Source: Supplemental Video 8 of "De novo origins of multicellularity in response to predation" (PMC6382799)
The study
The authors kept outcrossed populations of the green alga Chlamydomonas reinhardtii, ancestrally unicellular, with or without the filter-feeding predator Paramecium tetraurelia for 50 weekly transfers. They then isolated strains and compared their life cycles in the absence of predators.

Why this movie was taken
It is one of a series of time-lapses, one per strain, used to describe how each strain grows and reproduces. By the order in which the text cites the videos, this is strain B2-03, from population B2, which was kept with the predator; no label in the frames seen confirms this. Algae were diluted into fresh TAP medium in a 96-well plate, without predators, and filmed near the centre of the well bottom at 200x. The image is a single panel of what looks like transmitted light in colour; no stain or fluorescent marker is described, and green is the algae's own colour. Images were taken every 30 min for 72 h according to the methods, but the file has 91 frames, so its exact interval and time span are uncertain. No clock or scale bar is visible in the frames seen.

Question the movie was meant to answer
How does this strain grow and reproduce during the recording, and in what form are offspring released, if any?

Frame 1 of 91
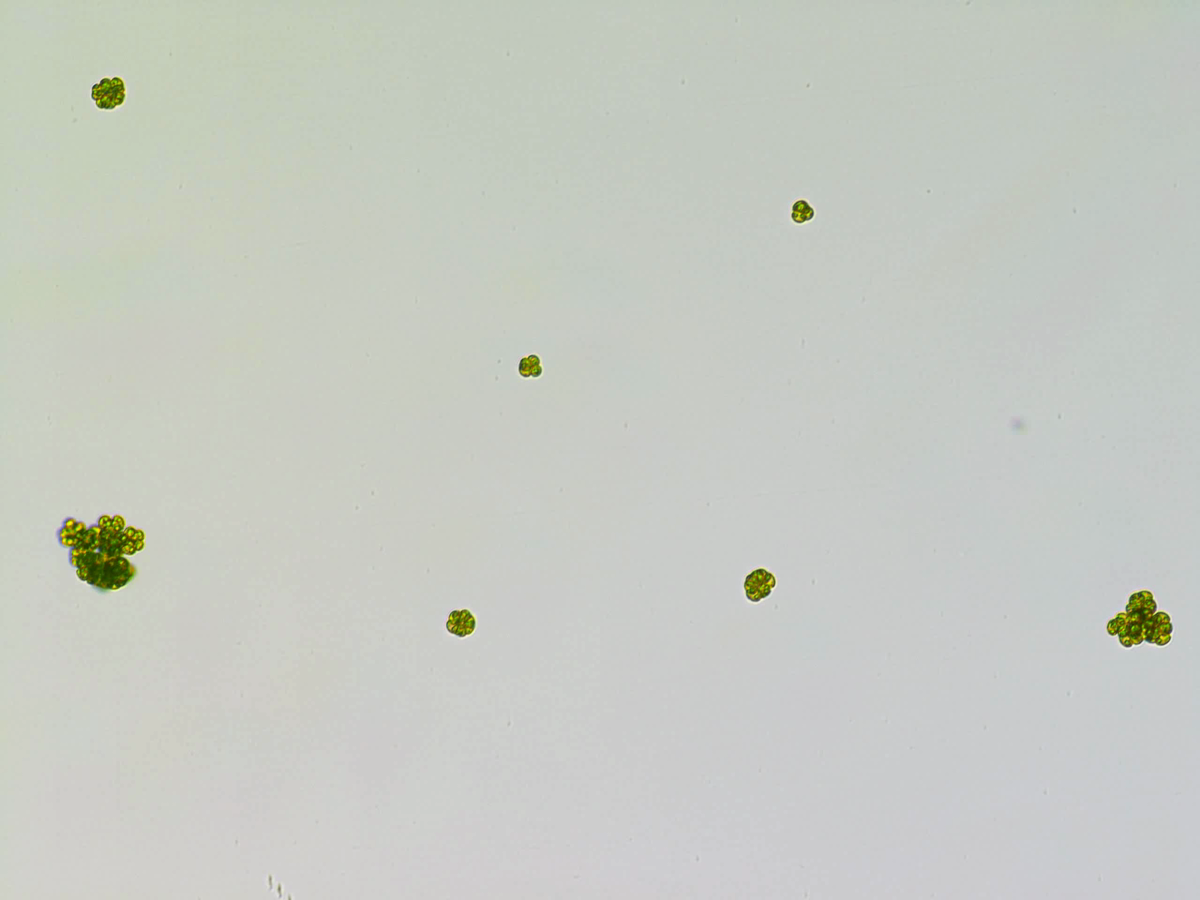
Chlamydomonas reinhardtii normally lives as single cells that swim with two flagella, each packed with a cup-shaped chloroplast whose chlorophyll makes the contrast here. In wild-type cells, a mother grows many-fold, drops its flagella and divides two or more times in quick succession (multiple fission) inside its own wall; the daughters then secrete a lytic enzyme that digests that wall, and swim off singly. If daughters stay held by retained wall or matrix, the same cycle builds a group instead. A filter feeder such as Paramecium takes in only particles small enough to swallow, so predation could favour such groups. With the predator absent and fresh acetate medium supplied, this recording asks whether the grouped habit persists as a heritable trait, and whether offspring leave as single cells or as groups.

At the start, the strain is already multicellular: I can see no clear single cells. Four- to eight-celled-looking packets, rounded and tight, lie beside two much larger clusters. In the larger ones the cells are bunched into lobes about the size of the free packets, which suggests successive rounds of division without separation, and that packets may be propagules. One frame cannot exclude aggregation, nor show whether any group is motile.

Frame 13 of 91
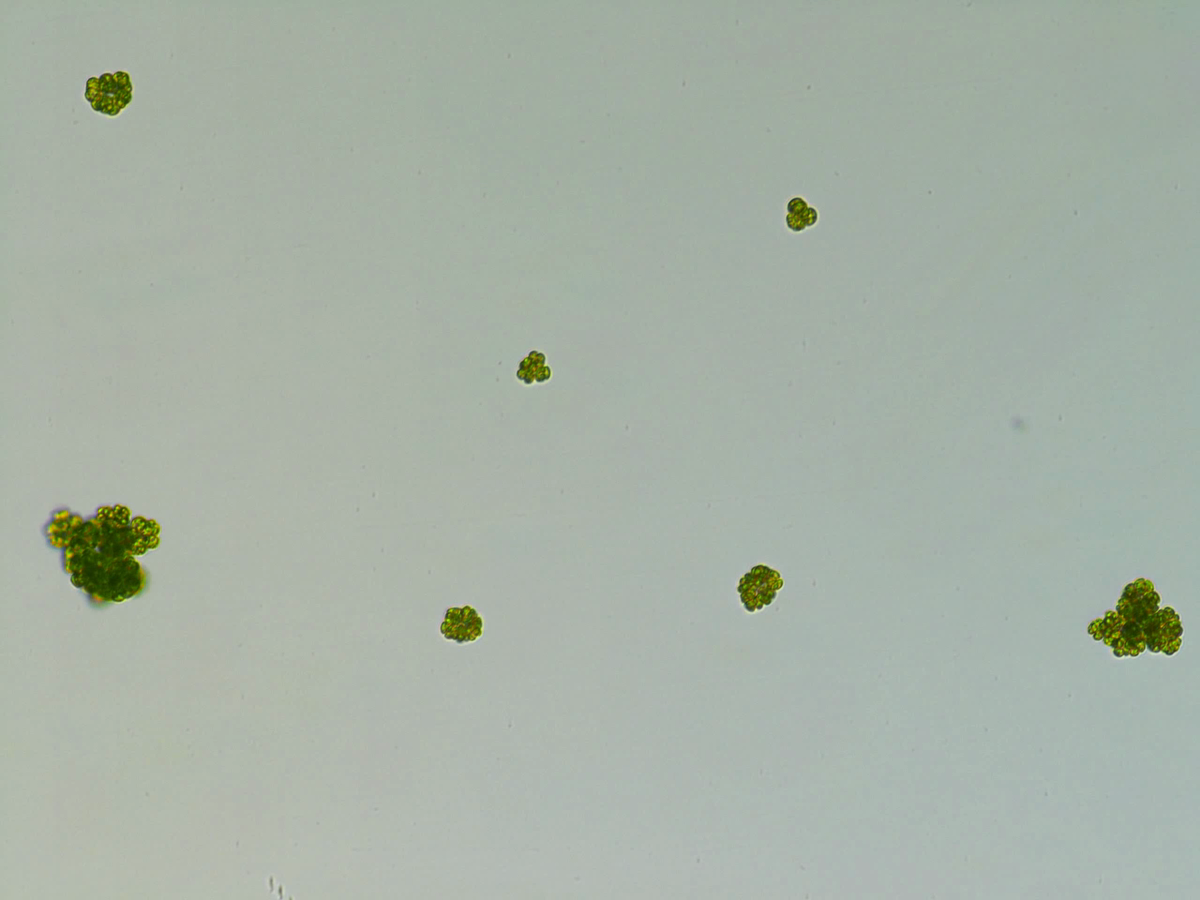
The groups are growing from within. All seven stay separate and at almost the same spots, with no cells arriving or fusing, yet each enlarges steadily: every group widens by roughly a third to a half. This weakens aggregation as the source of the added bulk, though it cannot say how the groups first formed. Holding position also suggests that they are not swimming. In other B2 isolates, cells keep active flagella but are shut inside a shared wall and cannot move the group (PMC5790280), so confinement is a more likely reason than lost flagella.

Cell enlargement and division both contribute, and the packets are out of step. In the middle packet, its neighbour below and to the right, and the packet nearest the largest cluster, cells first swell, then give way to smaller, more numerous ones that stay together, as expected if mothers have divided and the daughters remained attached. The smallest packet lags: it still shows about three plump cells, now larger and more distinct, so it has mainly been building biomass from light and acetate. No single cells or propagules have been released so far.

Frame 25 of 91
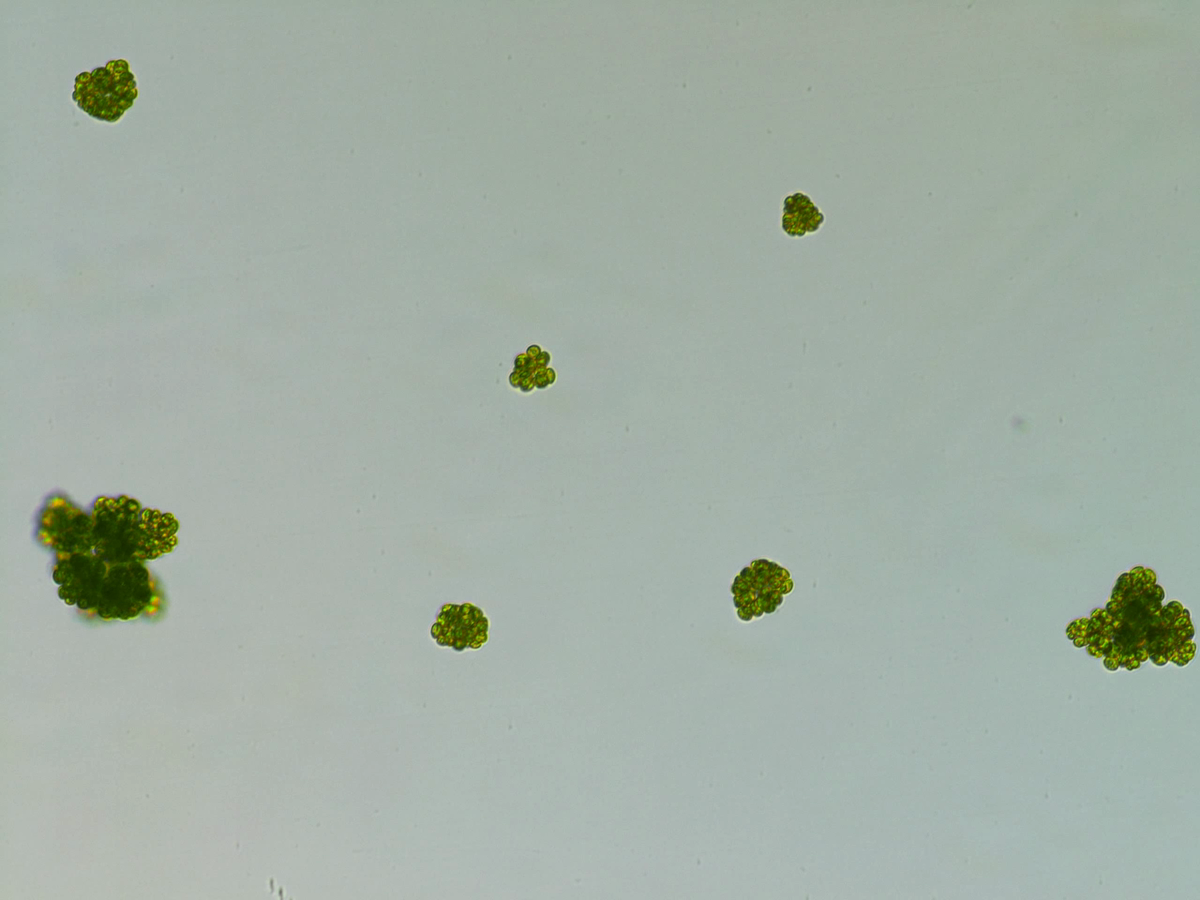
The packets keep growing by division without separation, and the smallest one now shows it most clearly. Its three or so plump cells give way, within the first few frames of this interval, to a compact packet of many smaller cells that still follows the old three-part outline, then enlarges as a unit. That fits each mother dividing, probably by multiple fission, with the daughters held by retained mother wall or matrix instead of hatching and swimming off; the image cannot tell which material binds them.

The other free packets widen by about a third, so if they are roughly round, their volume has somewhat more than doubled, with no cells joining from outside. In the largest cluster the lobes bulge apart and a pale cleft opens between its upper and lower groups, probably because growing lobes push against each other where attachments are few. This could precede breakup, but the halves remain together, and no single cells or propagules have left any group.

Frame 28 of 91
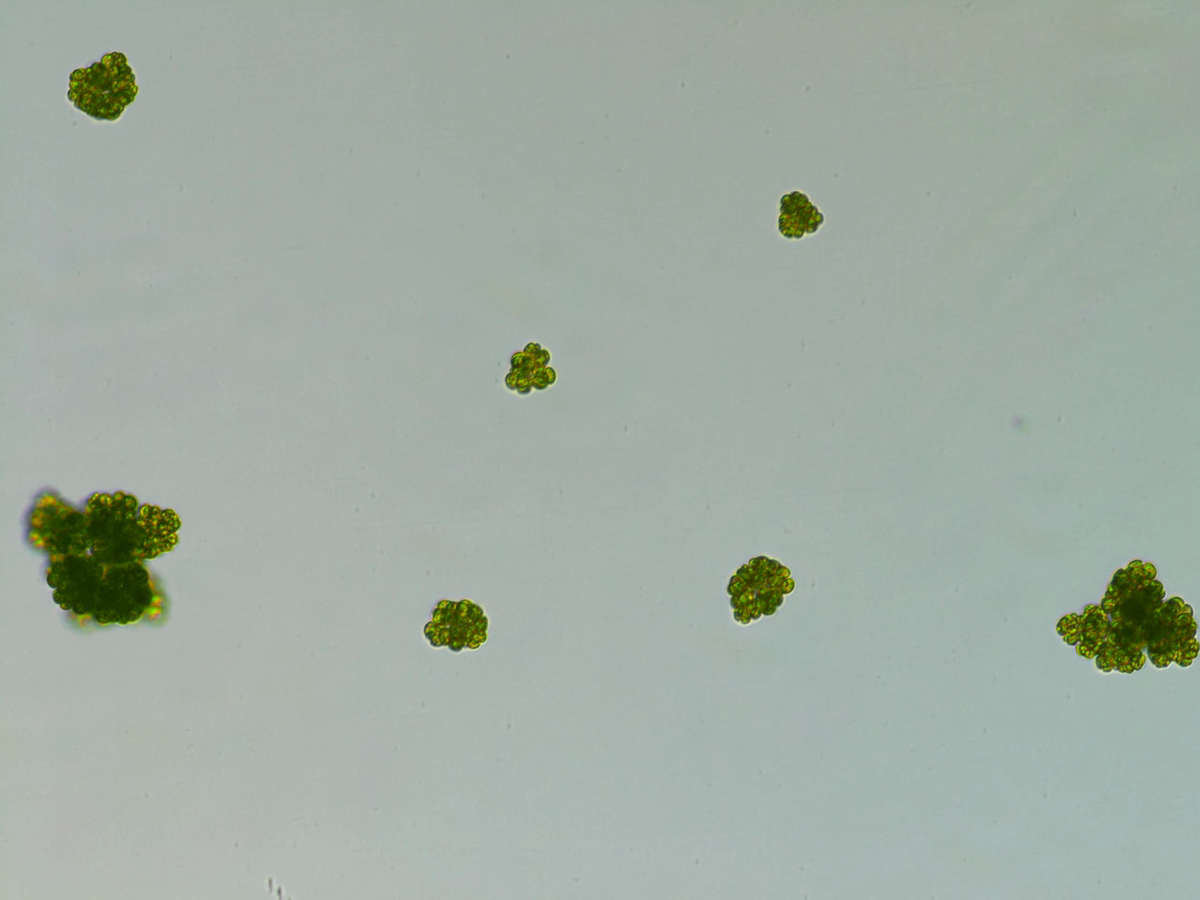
The groups are mostly in a cell-growth phase, but single cells within them are dividing at their own times. Every packet swells slightly while keeping its outline, the free ones widening by a little under a tenth. Most rim cells simply look plumper, which fits Chlamydomonas physiology: cells build biomass through a long G1 before a rapid burst of divisions.

In the middle packet, though, the round cell at its upper tip splits into a knot of smaller cells that stays in place, and a corner cell of the compact packet does the same. So even sisters within one packet do not divide in step, and the daughters remain where their mother sat.

In the cluster at the field's edge, the swelling lobes round up and a notch deepens between the lowest lobe and its outer neighbour, much as in the largest cluster. There the cleft persists without either half coming away. Probably each lobe is a clonal packet, tightly bound within but more weakly joined to its neighbours, so growth strains those joints first. No cells or packets have been released yet.

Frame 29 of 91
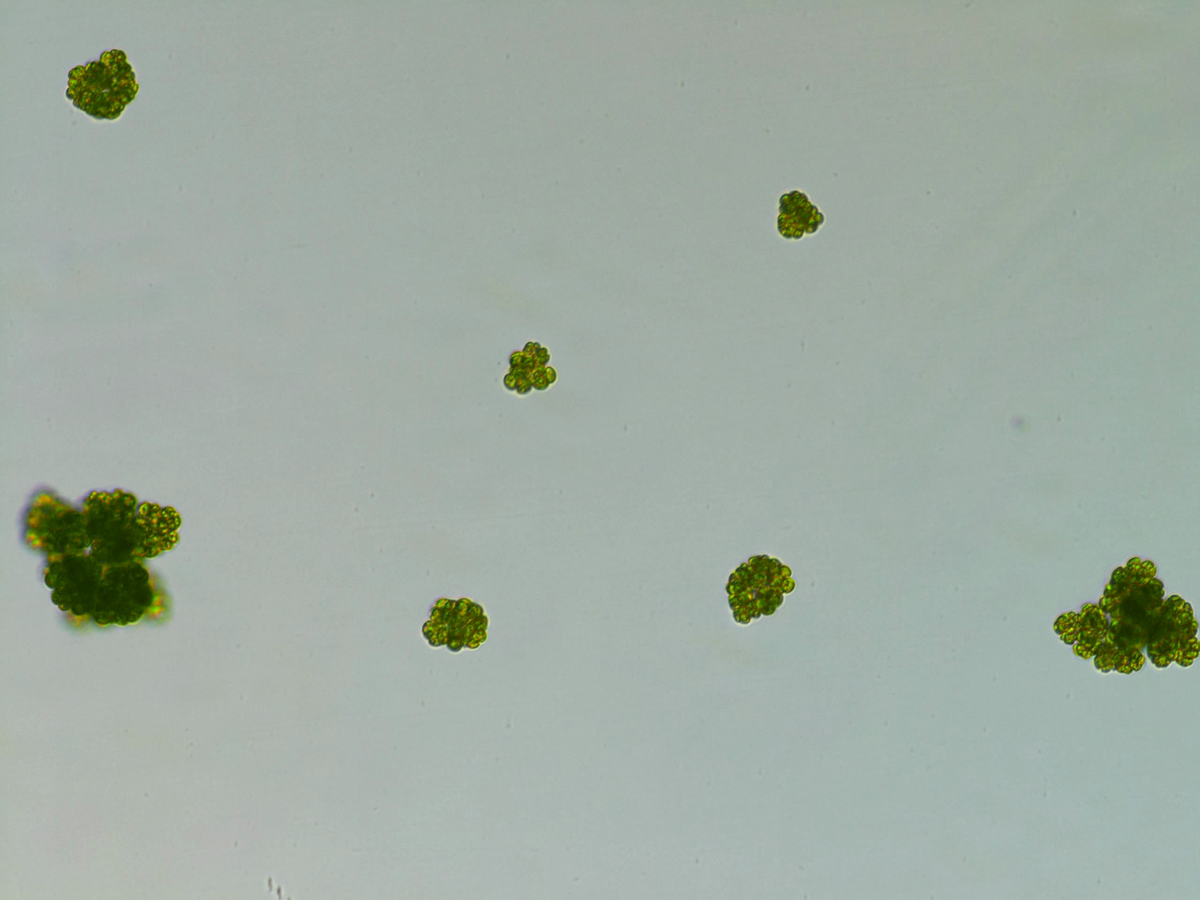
The groups do not visibly change over this single interval. All seven packets and clusters keep their outlines and relative positions, I can identify no new division, and no cell or packet leaves. One frame is short compared with the slow enlargement of *Chlamydomonas* cells before division, so this fits the continuing growth phase without adding evidence for it.

The largest cluster is still joined across its cleft: the pale gap between its upper and lower lobes is about as narrow as before, and the lobes on either side have not shifted relative to each other. If these joints are weak points, as I guessed, they are not giving way quickly here. Retained wall or matrix probably still bridges the lobes, although parts of the cluster lie out of focus and could hide further contacts.

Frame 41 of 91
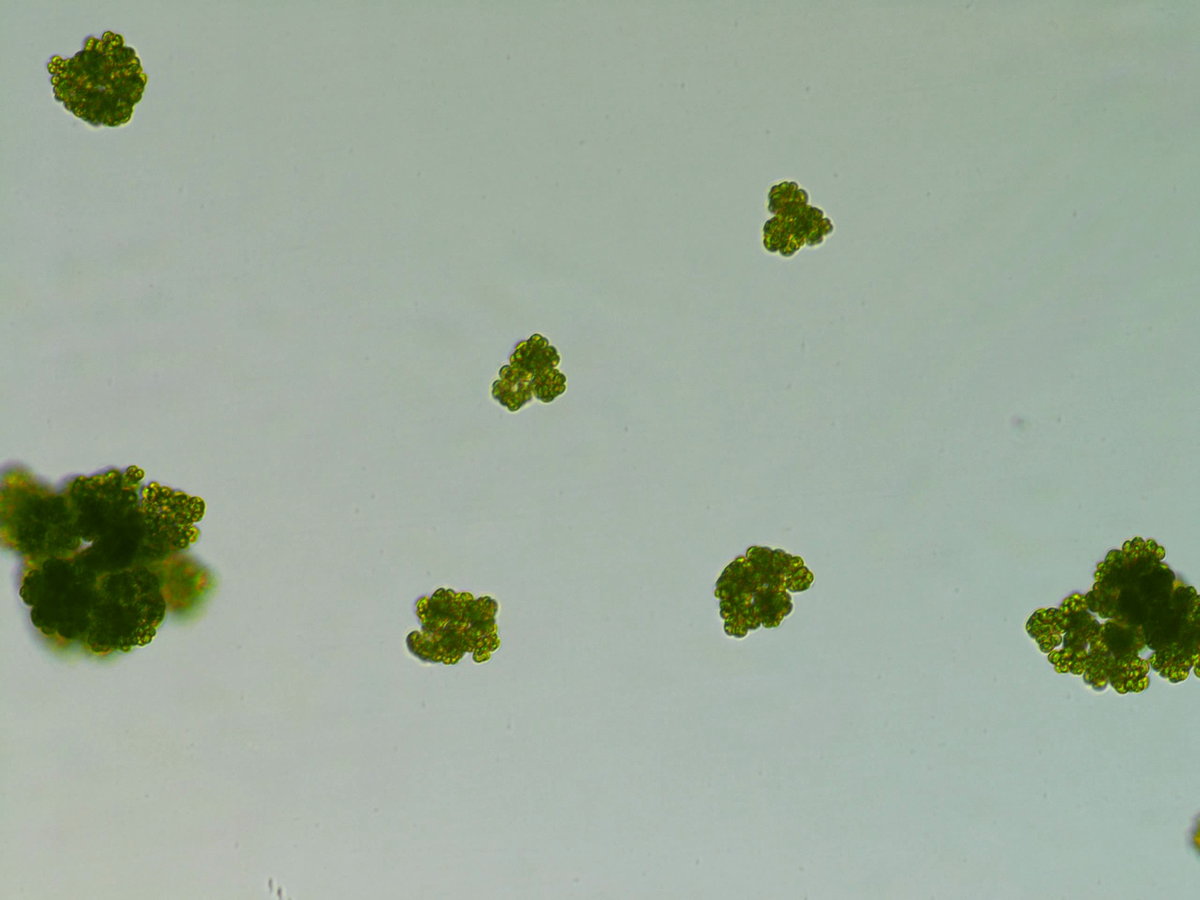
The free packets are turning into lobed clusters, which supports the idea that the large clusters are built by continued growth and division without separation. All the packets widen by roughly a third to almost a half. Width alone could come from swelling, since these cells can grow many-fold before dividing, but in the middle packet plump cells also give way to smaller, more numerous ones.

The smallest packet, which began as about three cells, now has three distinct lobes, so each lobe is probably the descendants of one founder cell. Daughters held by retained wall or matrix stay beside their sisters, and growth then pushes neighbouring families apart. The two lower packets form notches in the same way.

The first loosening comes at the end: one lobe of the middle packet opens around a central gap into small packets, and a flap of cells lifts from the edge of the lower packet left of centre. In the largest cluster a knob of about two cells pops up at the upper rim from one frame to the next and stays attached. Nothing has separated fully. A new group at the field's edge could have grown or drifted in from outside; its origin is unseen.

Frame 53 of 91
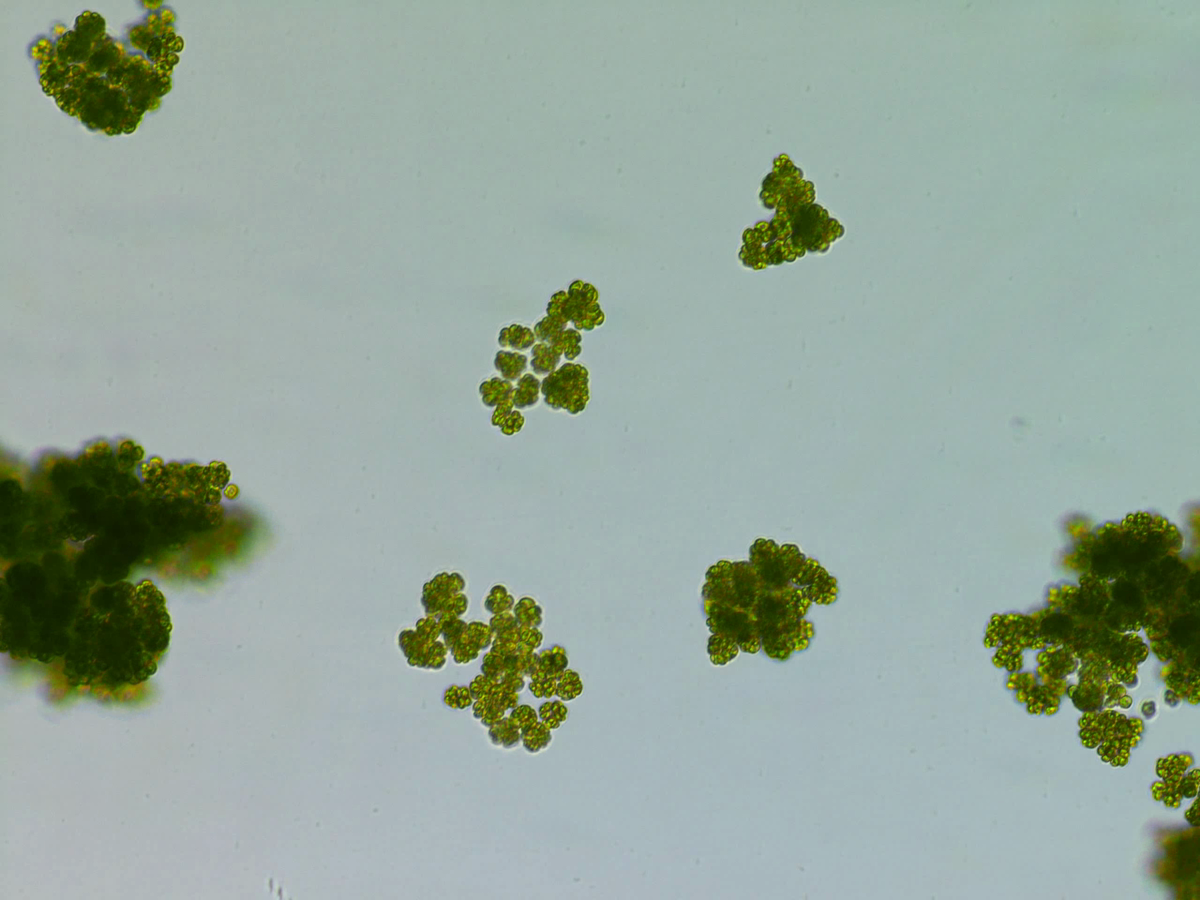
The strain has begun to break up, and it sheds offspring both as multicellular packets, the main form, and as single cells. The lower packet left of centre opens within about three frames after long slow growth, spreading into about a dozen small packets of several cells each, which stay close together and enlarge. The middle packet loosens in steps into similar units, and the three-lobed one starts to open only at the end, so timing differs between groups.

Such sudden opening suggests that a shared mother wall or matrix gave way under pressure from the growing cells, perhaps weakened by lytic enzyme, while the material around each packet held. The freed packets do not swim off, and some may remain tethered.

One round cell squeezes out of the largest cluster's rim and then sits just off it, a single-cell release. Twice, a lone oval cell lies beside the cluster at the opposite field edge for one frame only, as a swimming or drifting cell would. In other multicellular isolates from this evolution experiment, colonies are known to release motile single cells (PMC5790280). That cluster also loosens into packets and sheds two few-celled units below it, which stay nearby.

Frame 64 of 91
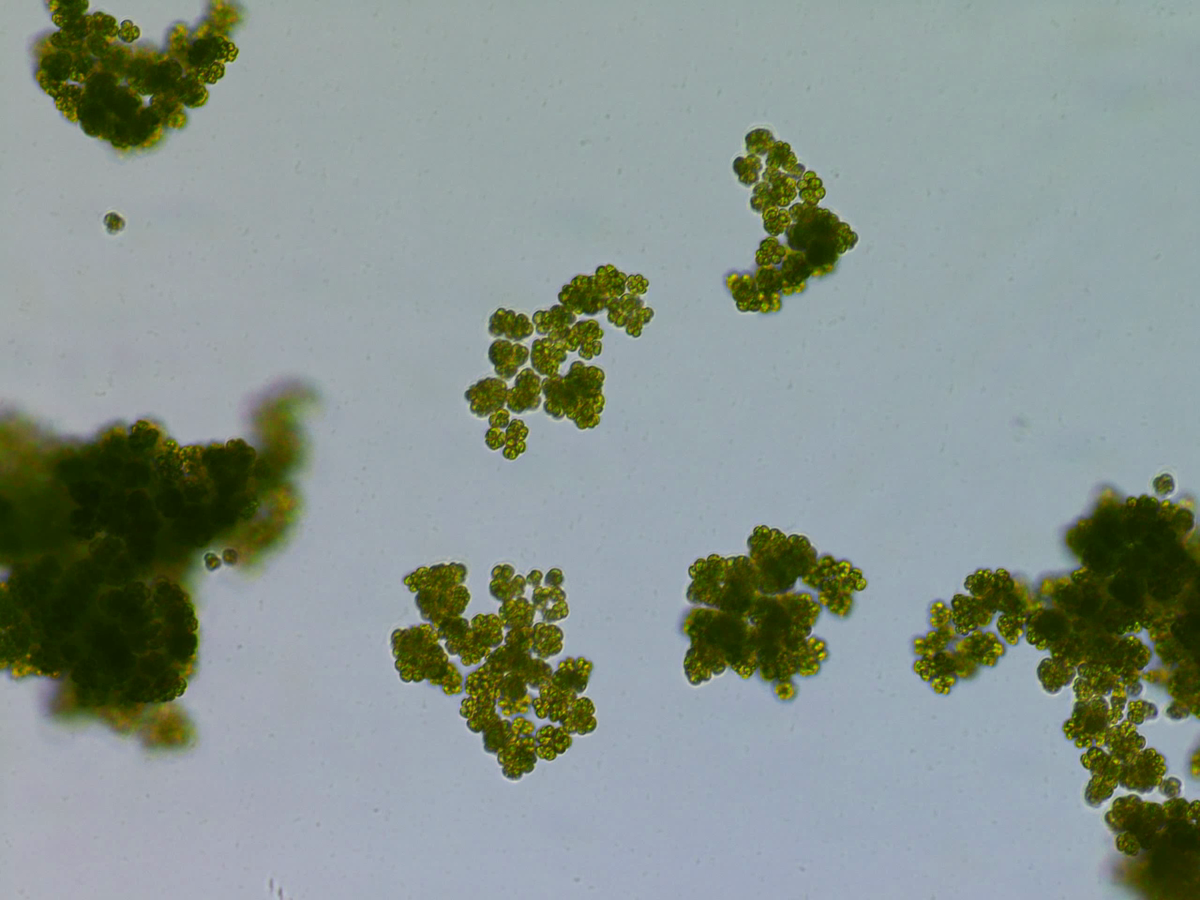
Breakup spreads to more groups, and single cells now visibly found new packets. The round cell shed from the largest cluster's rim develops internal divisions within a few frames, before out-of-focus lobes cover it. A smooth single cell appears at the top of the lower-left group and divides within about two frames, its daughters staying together; another beside the edge cluster does the same. Their quick division suggests that they left as well-grown mother cells rather than as newly hatched daughters.

Most units are still packets. The three-lobed cluster loosens at the tip of its upper arm, then that arm opens late into a string of packets, while its dense corner stays closed. The cluster at the opposite edge from the largest one swings out an arm of packets, and a few-celled unit settles just off its upper rim and grows there. In the lower-left group, packets swell and become lobed, so offspring resume growth where they lie.

A packet of about four cells appears just beneath the upper-left cluster, then farther below it one frame later, after which it stays put. It very likely came from that cluster and fell or drifted free. Two more small units appear together beneath the largest cluster at the end.

